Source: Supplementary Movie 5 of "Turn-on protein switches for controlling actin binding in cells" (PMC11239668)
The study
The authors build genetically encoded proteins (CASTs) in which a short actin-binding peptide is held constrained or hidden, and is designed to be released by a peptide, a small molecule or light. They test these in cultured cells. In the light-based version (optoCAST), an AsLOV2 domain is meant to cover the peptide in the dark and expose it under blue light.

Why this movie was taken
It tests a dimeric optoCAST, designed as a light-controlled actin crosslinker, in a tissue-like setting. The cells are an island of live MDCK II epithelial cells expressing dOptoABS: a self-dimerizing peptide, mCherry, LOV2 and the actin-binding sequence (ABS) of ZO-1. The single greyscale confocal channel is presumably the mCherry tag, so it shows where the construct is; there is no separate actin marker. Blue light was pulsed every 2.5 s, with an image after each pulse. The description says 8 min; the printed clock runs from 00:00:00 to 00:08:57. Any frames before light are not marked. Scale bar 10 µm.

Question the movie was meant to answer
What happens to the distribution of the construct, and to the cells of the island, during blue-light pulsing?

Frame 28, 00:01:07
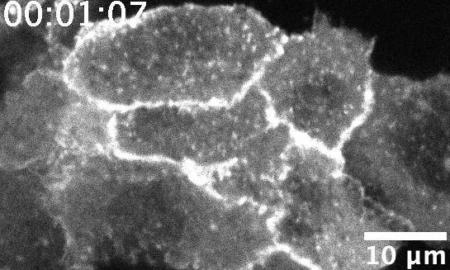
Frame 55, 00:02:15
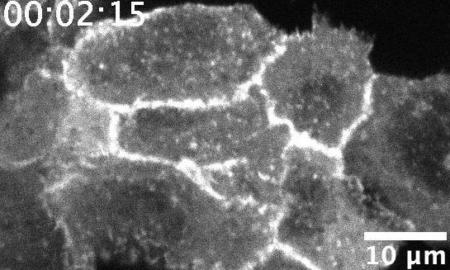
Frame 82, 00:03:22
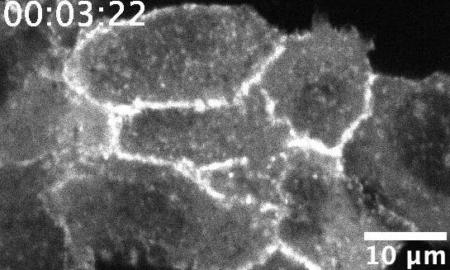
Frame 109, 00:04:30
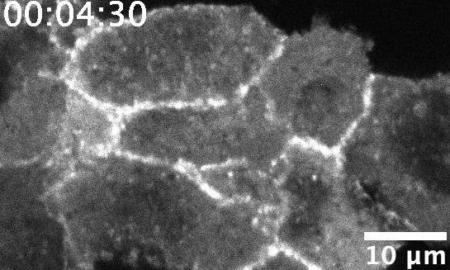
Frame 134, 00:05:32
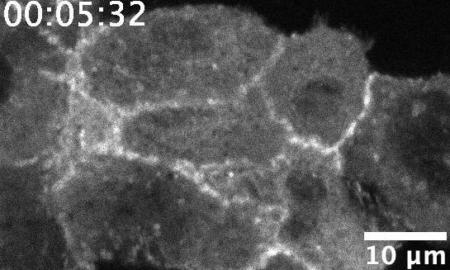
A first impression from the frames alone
One weak contact starts to open within the first minute, then grows into a streaked dark gap. Seen: at the start this contact is a thin wavy line. By about 0:45-1:00 it is beaded, with dark pockets beside it, while other contacts are thickening. The pockets merge, show parallel dark and bright streaks around 5:05-5:32, and then widen into a large dark area. This contact carried little construct from the start, and its opening begins minutes before the general loss of junctional signal. Inference: crosslinked cortex may pull on the weakest junction first, with the streaks being membrane tethers or interdigitating protrusions being drawn out. A basolateral space coming into the section, or light damage, would also fit.

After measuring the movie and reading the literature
One cell contact loosens before the others
In a patch of kidney cells carrying a light-switched actin linker, one of seven measured cell-cell contacts turns uneven within about 90 seconds and widens into an open gap minutes later, while two equally faint contacts do not.

What cannot be tested here comes first. The movie has no dark baseline, z-stack, cadherin or force readout, and no second MDCK island movie is supplied. The cause of what follows is therefore inferred.

One thin, wavy contact on the right of the island comes apart. It is 1 of 7 contacts measured. Between frames 1-12 and 19-36 its line becomes about half again as uneven and slightly dimmer, and this holds for all 27 small shifts of the measuring path (1.33-1.55). Four other contacts become smoother. Two bright, near-saturated ones do not: top-mid rises slightly and spiky-right by about a third, though from a low base. The early change is thus strongest at this contact, not wholly unique to it.

'Opening' in the first minute goes too far. A dim pocket exists at frame 1 and stays near two thirds of neighbouring cytoplasm until about frame 41; a fixed-box test did not separate it from controls. Early beading is in the lower half, while the first pocket is beside the upper half. Dark area reaches about 1 um2 by frame 106, 3.5 at frame 161 and 10.7 at frame 191, with a dip at frame 201. Appreciable area as dark as medium appears only in that last phase. Other junctions were losing construct from frame 99, so most of the gap comes after that. By the end 41% of the strip along this contact is dark, against at most 1% for the other six. The streaks are visible but oblique or nearly parallel to the contact and poorly aligned; tethers are not shown.

'Weakest first' came out against. Two of two contacts with equal or lower starting signal brightened, became smoother early and opened no broad gap. Construct level is not adhesion strength, so the mechanical version remains untested.

The best explanation is contraction and rounding of cells with crosslinked cortex, which the authors propose: about 55% detached in dOptoABS and 5% in mCherry-only islands. A pre-existing space entering the optical plane is the main rival, and a focus change is not excluded. Light dose was high.

Figure 6c evidently shows this island with the gap visible but unmarked; Supplementary Fig 12 shows HEK cells only. Contraction-driven gaps are known in endothelium and MDCK contact rupture under stretch is described. What is left is the time course of one contact.

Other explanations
1. Pre-existing side space or overlap entering the optical plane as cells round or change height, about 28%. For: pocket at frame 1, texture change compatible with focus change, single plane. Against: no in-plane drift or early step. It may act together with contraction and would explain the late widening too. Not separable without z-stacks.
2. Light damage, about 10%. For: 405 nm at 55% and 488 nm at 90% setting every 2.5 s; mean signal falls by a third. Against: mCherry-only islands detached about 5% (read from Fig 6c). A non-binding LOV control is missing.
3. Ordinary movement of a loose contact, unrelated to light, about 7%. For: no dark baseline; dimming from f3. Against: late gap fits the authors' light-dependent detachment.
4. Drift, bleaching or display alone: unlikely, since the same measurements leave the other six without a broad gap.

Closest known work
Nearest: PMC11239668 (source, passages and figures opened): same event class and evidently same island, before/after only. Left as new: the time course at one unmarked contact.
PMC10393062 (Opto-RhoGEFs, passages read): light-driven contraction of endothelial cells gives gaps, jagged junctions and detachment; differs in tool (p63RhoGEF) and cell type.
PMC13370384 (passages read): MDCK II island contacts rupture under stretch, fewer when contractility is moderately reduced; differs in external load and before/after scoring.
PMC5309899 (passages read): optogenetic RhoA raises MDCK traction and compacts tissue; the passages read do not report contact opening.
PMC2685374 (passages read): myosin II-dependent junction disassembly after PKC activation in HPAF-II cells; drug-driven.

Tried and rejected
Flank-normalised dark fraction was dropped for onset because the bright lower cell inflates it; right-cell cytoplasm was used. Edge tracking was unstable before f120. The fixed-box pocket test did not separate from controls. Streak orientation was too incoherent for tethers. My earlier claim that six other contacts do not bead was too strong: spiky-right rises in relative terms. Searches found no light-controlled actin crosslinker opening epithelial contacts; absence there is not proof.

